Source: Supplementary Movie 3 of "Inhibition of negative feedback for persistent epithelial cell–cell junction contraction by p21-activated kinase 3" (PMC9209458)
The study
The authors film the epithelium around the male genitalia of living Drosophila pupae. During metamorphosis (about 24 to 36 h after puparium formation) the genitalia rotate, and cells of the anterior compartment of segment A8 (A8a) move and exchange neighbours by remodelling their cell–cell junctions. The authors ask what the kinase Pak3 does in this process, using RNAi and a mutant.

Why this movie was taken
It is the control for actin imaging; a matching movie shows Pak3 RNAi cells. A8a cells express Lifeact::GFP, a label for F-actin (shown in grey, brighter where there is more labelled actin), driven by AbdB-Gal4, with no RNAi. Single panel. Confocal maximum-intensity projection at the level of the adherens junctions, 1 µm z steps. 120 frames; the printed clock runs from 00:00 to 59:30, read as min:s, so about 30 s per frame. Scale bar 10 µm.

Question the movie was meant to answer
Where is actin in control A8a cells, and how does its distribution at cell–cell junctions behave over time?

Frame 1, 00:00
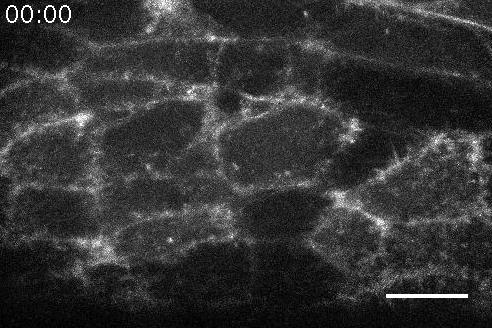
The A8a epithelium is a single sheet of cells held together by belts of E-cadherin junctions, each lined on both sides by cortical F-actin. As the genitalia rotate, these cells must move yet stay sealed, so they swap neighbours: in this and other epithelia, myosin II pulling on junctional actin shortens some contacts, while new contacts grow between cells that were apart. The actin at each contact therefore has to bear tension and also be remodelled. Pak3, a kinase of the family that acts downstream of Rac and Cdc42, is a candidate regulator, and this control sets the normal actin pattern against which its loss will be judged.

At the start, Lifeact::GFP outlines cells roughly 10–15 µm long, many of them elongated along a common axis. F-actin is concentrated at the cell borders but unevenly: some contacts carry a thin line, others a broad, fuzzy band, and the densest patches sit mostly where three or more cells meet. Short, fine spikes project from the border of one cell into a dim neighbour, probably small protrusions. Cells differ in overall brightness, probably from uneven driver expression, so actin is best compared along one cell's border. One frame cannot show which contacts are shrinking or growing.

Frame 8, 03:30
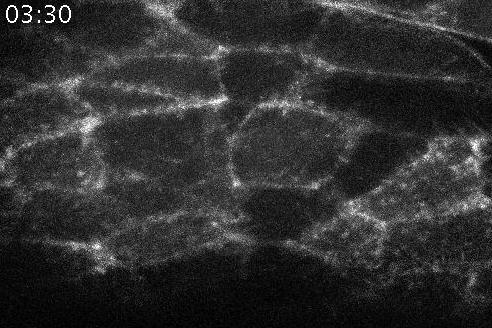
The A8a cells are redistributing junctional F-actin within minutes, well before any neighbour exchange is clear. Along the upper border of the large left-central cell, patchy, fuzzy actin has become a straight, dense cable, most sharply after about 02:00 and brightest toward its end beside the small dim gap. Filaments there are probably being bundled and pulled taut by myosin II, though neither myosin nor tension is visible here.

Elsewhere actin is lost: the broad mesh between this cell and its rounded neighbour thins, and the dense patch on that neighbour's far side disperses, leaving a narrower rim. The patch at the left multicellular vertex persists, so turnover differs between sites. Fine spikes on the bright cell's border come and go, as expected for short-lived protrusions.

The cell's lower border also fades, but a slight focus shift could contribute, so I would not call that junction loss.

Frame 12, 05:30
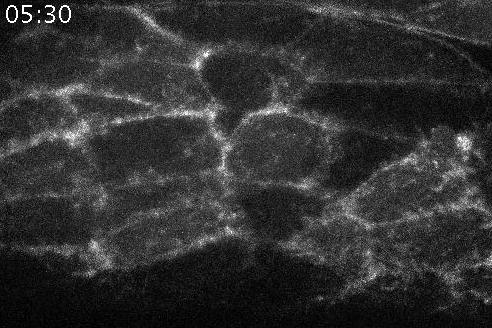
The large left-central cell and its rounded neighbour are rebuilding F-actin along the contact between them, reversing the thinning seen earlier. At 03:30 a faint, diffuse mesh lay between them. From about 04:30 it brightens and narrows, and by 05:30 it is a dense, kinked band that meets the upper cable beside the small dim gap. Local polymerisation or gathering of existing filaments could each do this, and the two cortices are probably being drawn together. Lifeact cannot separate these possibilities, and some of the signal could come from either cell. The contact is not clearly shorter and the dim gap remains, so this is actin turnover without a visible neighbour exchange.

The upper cable persists. Actin also concentrates at the upper-left corner of the dim cell above, while the long left vertex patch loosens by 05:30, so even that site is not fixed. The left-central cell's lower border returns as a thin line from 04:00, confirming that this junction was not lost.

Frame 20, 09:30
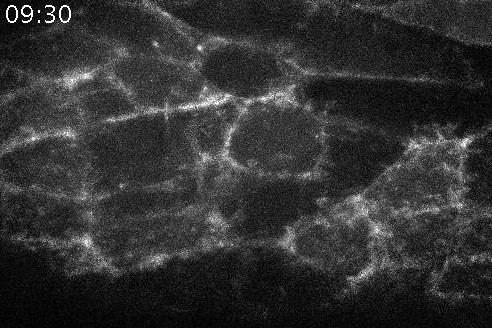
The left-central cell and its rounded neighbour do not keep their dense shared actin band. Between 06:00 and 07:00 it loosens: the rounded cell keeps a bright cortical arc, while the left-central cell's edge lies further back, with a loose actin mesh between them. The drawing together suggested earlier was therefore transient at most. The mesh could be a widened, overlapping contact or part of another cell coming into view, so I would not call it junction loss.

Just above, the small dim gap, probably the lower tip of the dim cell, narrows by 08:00 and is closed by about 09:00. The dim cell becomes oval, and the upper cable now runs almost continuously onto the rounded cell's cap. Actomyosin tension along this line may have squeezed the tip out, a possible step toward neighbour exchange, though the new contacts are not resolved.

On the far side of the cable, a wedge-shaped cell draws back its pointed tip. The larger cell behind it now lies along the left-central cell for about 11 µm by 08:30, up from about 6–7 µm at 05:30. A contact can therefore lengthen here while staying rich in F-actin, and the cable is held between partners whose shares of it change.

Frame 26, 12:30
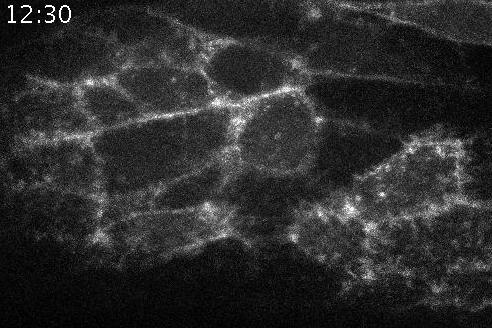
The A8a cells now link their separate actin segments into one cable shared by several cells. At 09:30 the upper cable faded toward the left neighbour; by 12:30 F-actin runs in a nearly straight line from that neighbour, over the left-central cell, to the rounded cell's cap. Such alignment suggests tension passed from cell to cell, probably by myosin II. The small gap stays closed.

The left-central cell and its rounded neighbour draw together again. Between 10:30 and 11:30 the loose mesh collapses into a short, clumpy band, and the rounded cell narrows. A widened contact compacting fits best, though a withdrawn cell tip is possible.

Below, the left-central cell's lower border sharpens into an oblique line by 11:00. The slim cell beneath then appears to retreat from the left vertex, leaving diffuse actin there by 12:30, while the left-central cell's left border gains a thin line. This may begin a neighbour exchange, but no new contact is resolved.

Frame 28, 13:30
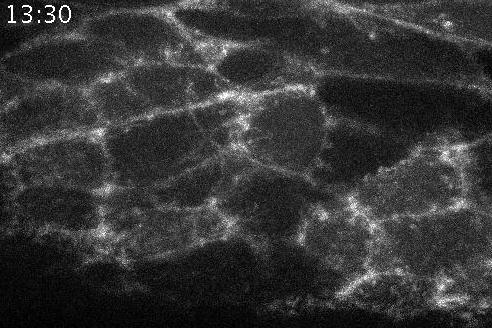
The A8a cells keep their shared actin cable, which now continues clearly through the left neighbour and remains densest above the contact between the left-central and rounded cells. Many borders across the sheet sharpen together between 13:00 and 13:30, so a shift in the imaged depth probably explains much of the change, including the apparent shrinkage of the dim oval cell.

The contact between the left-central and rounded cells stays clumpy, with fine strands spreading from it and crossing the left-central cell's right end. They could be protrusions, cortical filaments or the edges of an overlapping cell, so my earlier "compacted" contact was too simple. At the left vertex, actin now forms compact spots joined by a clear border, and the slim cell still falls short of it. That is consistent with an exchange but does not prove one.

At the lower right, patchy actin at 13:00 becomes a dense arc by 13:30. Local filament bundling may contribute, since the gain began before the depth change.

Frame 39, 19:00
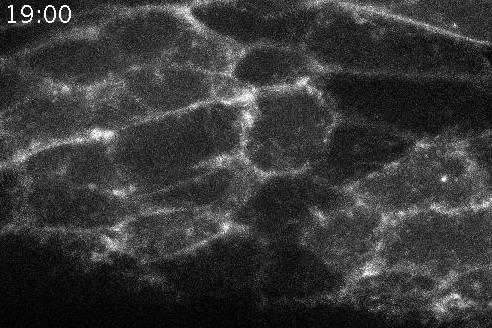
The left-central and rounded cells now settle on one well-defined, actin-rich contact. The clumpy mesh resolves by 14:30 into a narrow band running from the cable to the rounded cell's lower corner, and it stays dense, though beaded, through 19:00. The strands crossing the left-central cell's end mostly fade, except for a fine spike hanging from the cable. This contact does not clearly shorten, so high F-actin here does not by itself mean that the junction is shrinking; it may be reinforcing a contact under load.

The left-central cell's opposite border behaves differently. It is a clear line until 16:00, then loses actin along its length by 19:00, while the vertex where it meets the cable stays bright. Its ends have not converged, so filaments were probably disassembled or moved rather than the junction collapsing.

The dim oval cell broadens again and lies against the rounded cell's cap, so its earlier shrinkage was reversible. The dense lower-right arc fluctuates, then disperses, so that gain was not lasting. No neighbour exchange is resolved.

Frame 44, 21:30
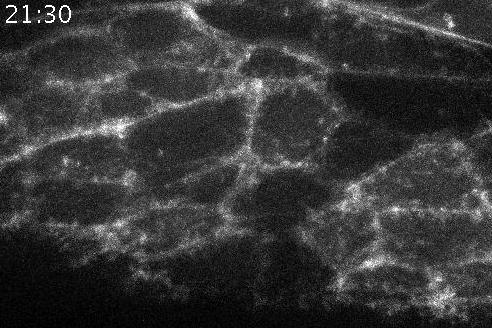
The left-central and rounded cells thin the F-actin along their shared contact without shortening it. The dense, beaded band of 19:00 loses its upper clumps from about 20:30 and is a finer, straighter line by 21:30, if anything slightly longer. The vertex where it meets the cable stays bright, so focus alone is an unlikely cause. Filaments were probably disassembled or moved toward the vertex, and the reinforcement I suggested earlier was at best temporary.

The rounded cell also loses the dense actin of its cap, while the dim oval cell flattens and its opposite border brightens by 21:00. The cable thus weakens at this end but stays dense farther left, where a border from the cells above joins it ever more clearly.

The slim cell gains a distinct actin outline at its blunt end by 20:00. Its border with the left-central cell briefly splits into two strands, perhaps separate cortices or overlapping edges. The left-central cell's left border reappears faintly near 20:00, then fades, supporting actin turnover rather than junction collapse. No neighbour exchange is resolved.

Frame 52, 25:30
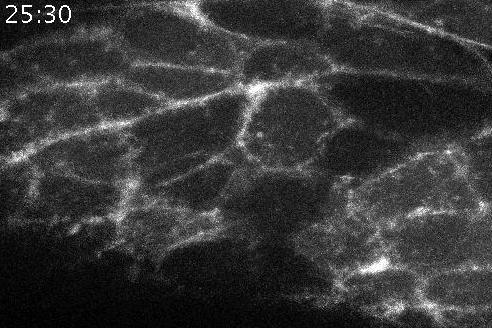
The A8a cells send a wave of F-actin through one contact, which then begins to shorten. At the lower right, the border between the small rounded cell and its larger right-hand neighbour is thin at 21:30, broad and dense at 23:00 to 24:00, then fades while its lower vertex becomes the brightest spot there by 25:00. Filaments may have flowed to the vertex, as in the actomyosin flows known from other epithelia, or been lost along the border and assembled there. The contact shrinks from about 6.5 µm at 22:00 to about 4.7 µm at 25:30. In moving A8a cells, junction length falls as myosin II rises [PMC4682055], so contraction is the likely cause, although myosin is not labelled here.

The left-central and rounded cells re-densify their shared contact by 23:00, so its thinning was transient. Actin then accumulates at the cable vertex, and the lower end appears to move up toward it, leaving the contact tilted and about 1 µm shorter as the rounded cell regains a smooth outline. Neither shortening is yet a neighbour exchange.

On the left, the bright cable spot disperses after 23:00 while actin strengthens at the vertex below, beyond the slim cell's tip.

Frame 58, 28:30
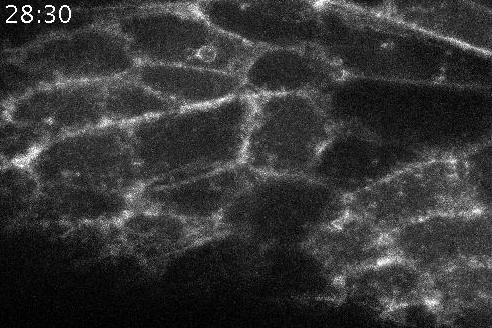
The A8a cells now separate two outcomes of actin focusing: one contact recovers while another keeps shrinking. The left-central and rounded cells disperse the F-actin focus at their cable vertex. It stays intense until about 26:30, then dims as actin broadens along the upper contact; by 28:00 to 28:30 the lower half is denser and narrower. Filaments may have spread down the contact, or been lost above and assembled below. The contact straightens and regains about 8 µm, so the earlier shortening looks like a reversible pulse. In other epithelia, such pulses often fail to give lasting shortening unless something holds the gain.

At the lower right, the small rounded cell and its right-hand neighbour shorten their contact further. The bright cell above pushes a pointed corner down between them, and the contact falls from about 5 µm at 27:30 to 3 µm at 28:30, while the focus at its lower vertex spreads into a short arc.

The slim cell's outline again reaches almost to the left vertex, which weakens the idea of an exchange there. The cable persists.

In a cell above the cable, a small actin ring appears faintly by 27:30 and is brighter and more compact at 28:30. It is possibly F-actin around a vesicle, such as a macropinosome.

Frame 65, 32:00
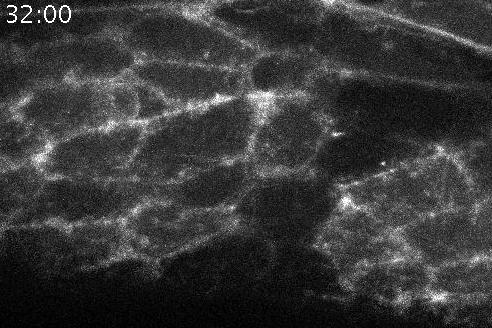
The left-central and rounded cells gather F-actin at their cable vertex again, a second cycle of the focusing seen near 25:30. Between 31:00 and 32:00 a dense wedge builds at the top of their contact while its lower part thins. Flow toward the vertex, or local assembly above with loss below, would both fit. The contact tilts again but stays about as long, so this too looks like a pulse without lasting shortening.

The left-central cell rebuilds its left border, diffuse at 30:00 and a clear line from the cable by 31:00, which confirms that this junction survived its actin loss. The left neighbour's lower border sharpens at the same time, so a depth shift may contribute. Its left vertex patch becomes more compact, but no neighbour exchange is resolved.

At the lower right, actin peaks at the bright cell's tip near 31:00–31:30 as the arc below disperses. The small ring is gone by 29:00, consistent with a vesicle shedding its actin or leaving the imaged depth.

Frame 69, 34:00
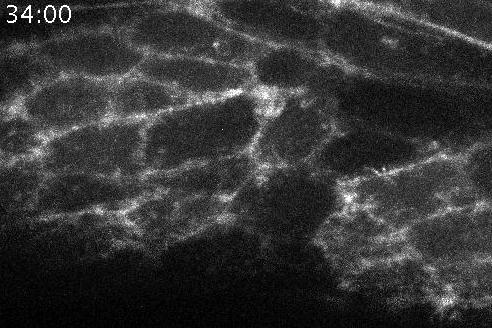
The left-central and rounded cells keep most of their shared F-actin packed just under the cable, while the rest of the contact slims to a fine line by 33:30. The wedge rounds into a knot by 34:00, and a smaller actin patch appears at the rounded cell's lower corner from 33:00. Actin is therefore gathering near both ends of the contact, but it does not clearly shorten, again separating actin accumulation from lasting shrinkage.

The left-central cell's left border swings from oblique to upright as its lower end shifts toward the rounded cell, and it becomes fuzzier. Its lower border becomes more continuous while the slim cell below flattens. Uneven pulling could do this, though a depth shift probably contributes, since the tissue's lower edge dims.

At the lower right, the vertex focus peaks at 32:30, then spreads. Higher up, an actin ring appears at 33:00 and is a compact spot by 34:00, strengthening the idea of recurrent actin-coated vesicles.

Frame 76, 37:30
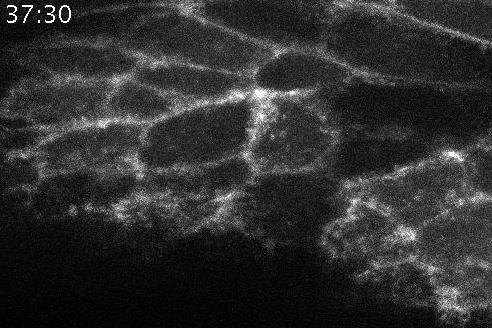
The left-central and rounded cells release the F-actin packed under the cable back down their shared contact, as they did after the earlier focus. The knot loosens into a loop by 34:30, and from 36:00 actin thickens below a still-bright vertex. By 37:30 a broad, fuzzy band lines the contact, mostly toward the rounded cell. Spreading or new assembly could each do this. The contact becomes more upright but no shorter, so this third accumulation also brings no lasting shrinkage.

At the lower right the outcome differs. The contact between the small rounded cell and its right-hand neighbour has stayed near 3 µm since 28:30, less than half its earlier length, so this shortening has held. Actin leaves the left vertex and, from 36:30, condenses at the top of that contact, where the bright cell's corner meets the other two.

The dim oval cell widens again from 36:00, and its border with the rounded cell sharpens into a bright line, so its shape remains reversible; a depth shift may exaggerate this.

The left-central cell's left border turns diffuse by 35:00, then returns with actin concentrated at its lower vertex by 37:00. A faint ring inside this cell appears only at 36:30, possibly another short-lived actin-coated vesicle.

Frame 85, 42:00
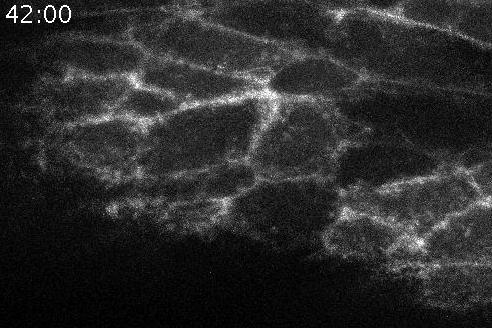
The A8a cells draw their shortened lower-right contact into a single actin knot. By 38:30–39:00 F-actin condenses into a spot about 2.5 µm across, covering much of what remains between the small rounded cell and its right-hand neighbour, with the bright cell pointing in from above. Cells this close to meeting at one point resemble the midpoint of a neighbour exchange. The knot then spreads up the broadening border of the small rounded cell by 40:00–40:30 and becomes a looser, branched patch by 42:00, its base beginning to widen sideways. Filaments may flow or be assembled and lost locally. The bright cell's other tip loses its focus as actin thickens along its upper border, then a line links that tip to the vertex below.

The left-central and rounded cells again shift actin toward the cable. Their broad band narrows by 39:00, and from 41:00 a dense arch joins cable and upper contact while the lower part stays thinner. The contact tilts without shortening, so this fourth accumulation looks like remodelling under load. The left-central cell's left border fades once more, though the tissue's left edge also dims, suggesting a depth shift.

A small actin spot in the rounded cell, clear from 39:00 to 41:00, may be another coated vesicle.

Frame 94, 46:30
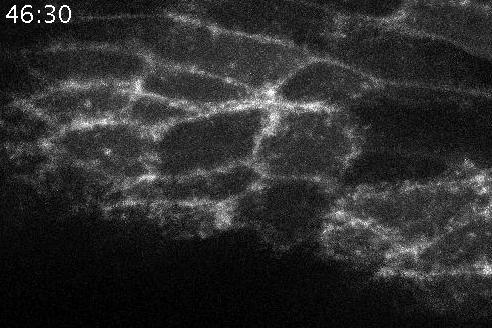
The A8a cells at the lower right probably pass through a neighbour exchange. The knot where the shrunken contact ended stretches from about 43:30 into an actin bar along the bright cell's base, roughly 5 µm long by 46:30 and lying across the old contact's direction. The small rounded cell and its former right-hand neighbour now stand apart at this depth, with the bar and a dim sliver between them. A contact has thus shrunk and a new edge has grown in its place. The sliver is probably the cell below, but its borders are not resolved as the tissue's lower edge dims, so the new partner is uncertain.

The cells around the cable vertex run a fifth focusing cycle. From 43:00 to 44:00 actin condenses into a compact knot at the tip of the dim oval cell, while the left-central and rounded cells' shared contact holds a broad, fuzzy band. By 46:30 the knot has loosened into a star where several borders meet, and the rounded cell's cap, thin at 42:00, is dense. Filaments probably spread along these borders, although local assembly would also fit. This contact stays about 8 µm long, so no exchange occurs here.

The left-central cell's left border is a line at 43:00, breaks up by 44:00 and fades again, leaving a bright lower vertex.

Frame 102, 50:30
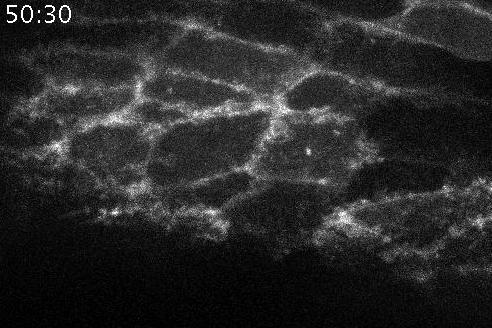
The bright lower-right cell keeps the edge it gained while focusing F-actin elsewhere. The actin bar along its base remains about 5 µm long through 50:00, so the small rounded cell and its former neighbour stay apart; the probable exchange has not reversed. The bright cell's blunt left tip gathers actin into a dense knot by 50:00–50:30, while the outline of the small rounded cell beneath it dissolves and the border between them breaks up. Filaments may have flowed to this vertex or assembled there; the tissue's lower edge also dims, so a depth shift may exaggerate the loss.

The left-central and rounded cells disperse the star at the cable, and their contact becomes a more even, tilted line that is no shorter. The left-central cell's left border is rebuilt as a continuous line by 48:00–49:00, then thins again.

Below, the slim cell's dark profile shortens toward the rounded cell, and the dim cell beside it gains a clear oblique border with it from 48:30. This resembles its earlier, reversible retreat, so no exchange is established there.

The rounded cell extends fine spikes into its dim neighbour at 48:00; these shorten within about a minute, leaving a ragged, actin-rich edge. Bright spots inside it are possibly actin-coated vesicles.

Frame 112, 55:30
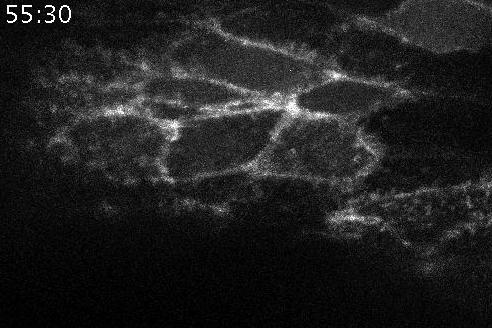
The left-central cell and its left neighbour rebuild F-actin along their contact, this time as a dense band rather than the earlier thin lines. The border is faint at 52:00. Actin then condenses at its upper and lower vertices by 54:00, and by 55:30 it fills the span between them. Spreading from the vertices would fit, as would assembly along the border. The contact stays about as long, so this is reinforcement or turnover, not shrinkage.

The cable's right-hand vertex tightens into a compact knot while the contact with the rounded cell slims to a line by 54:30, then thickens slightly. This contact leans further and lengthens modestly, from about 8 to 9 µm, so actin packed at its vertex accompanies extension, not shrinkage. Shear as the cells slide past each other would fit. Farther left, the cable resolves into parallel strands, perhaps the separate cortices of adjoining cells or a thin cell between them.

The dim oval cell flattens and becomes more angular, and the rounded cell's spiky far edge smooths into a rim, probably as protrusions retract. The slim cell's outlines fade with the tissue's lower edge, so a depth change probably explains that loss. No further neighbour exchange is resolved.

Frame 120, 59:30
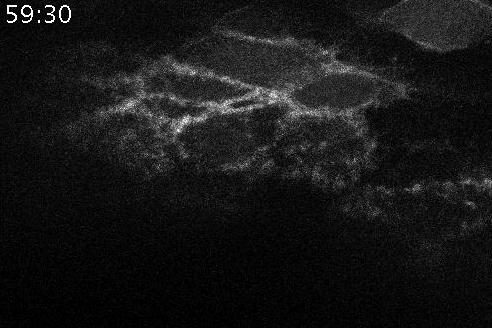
The A8a cells end the hour with their F-actin still strongest along the cable, while the sheet below is probably leaving the imaged depth. Borders of the left-central, rounded and lower-right cells fade together after 57:00, nearly vanish at 59:00 and partly return at 59:30, too synchronous for junction loss. The coarse actin mesh across the rounded cell may be cortex above or below its junctions.

Around the cable vertex, some remodelling is likely real: the knot broadens into the upper contact at 57:00, then loosens into several strands by 57:30–58:00, another focus-and-release cycle. The dense band on the left-central cell's left border breaks up by 57:00, leaving its upper vertex bright, so that reinforcement was brief.

The cable strands now clearly enclose narrow dim profiles, so my "one shared cable" was too simple: it probably includes borders of slim, wedged cells. Across the hour, junctional actin cycled repeatedly, mostly on contacts that held, while one lower-right contact shrank and was probably replaced in a neighbour exchange.

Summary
The A8a cells form a sealed sheet whose junctions are lined by F-actin. Myosin II is known to pull on junctions here, shortening them during neighbour exchange [PMC4682055]. In this movie, cells rebuilt junctional actin within minutes while most contacts held. Patchy bands at 00:00 straightened into a cable by 03:30, which ran across several cells by 12:30, as a small dim gap beside it closed (about 09:00) and a wedge-shaped cell drew back (05:30–08:30). The left-central and rounded cells repeatedly gathered actin at the cable vertex (near 25:30, 32:00–34:00, 42:00, 44:00 and 54:30) and released it along their contact, which shortened only briefly and ended longer (about 7 µm at 15:00, 9 µm at 55:30). At the lower right, by contrast, a contact shrank from about 6.5 µm (22:00) to 3 µm (28:30), was drawn into an actin knot (38:30–39:30), and gave way to a new actin-rich edge about 5 µm long by 46:30: a probable neighbour exchange. Loss of signal from the lower edge began near 35:00 and spread to most borders after 57:00, probably through a depth shift.

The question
The movie answers much of this. F-actin in control A8a cells lies mainly at cell borders and is enriched at multicellular vertices and along the cable (12:30, 28:30, 42:00). Its distribution is uneven and short-lived: individual contacts switch between thin lines, dense bands and vertex foci within about 1–5 min (19:00–28:30, 37:30–46:30). Actin relates to remodelling in more than one way: vertex foci accompany shrinkage at one contact and only pulses, or slow extension, at another. The exchange is only probable, because the cell across the new edge is unresolved. Depth shifts (13:30, after 35:00) and uneven expression limit intensity comparisons, and Lifeact cannot assign signal to either cell of a pair. In the matching Pak3 RNAi movie, actin forms much larger, spiky patches (typical largest patch about 22 µm², against about 4.5 µm² here), so the control's actin is comparatively confined to thin borders and small foci. This compares one movie of each, with display scaling unknown.

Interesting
First, why does vertex actin end in shrinkage at one contact and not at the other? A ratchet that holds each gain may act at the lower right, or pulls there may be less opposed. I am confident of the sustained shortening, fairly confident of the exchange, and not confident of flow. Imaging myosin II, E-cadherin and actin together in stacks, with photoactivation of actin, would separate flow from local assembly and show what holds the gain.

Second, the cable spans several cells and at 59:30 encloses narrow dim profiles. It may be a tension line along slim, wedged cells, possibly guiding tissue movement. I am moderately sure of the alignment, much less of tension. Laser cuts along and outside the cable, with a membrane marker to resolve the slim cells, would test this.

Third, small actin rings appear, compact and vanish within about two minutes (clearest at 28:30, again at 33:00–34:00 in the same area). They may be macropinosomes or other actin-coated vesicles, perhaps recycling membrane. The rings are clear, their identity a guess. Dextran uptake and Rab5 or PIP3 reporters would test it.

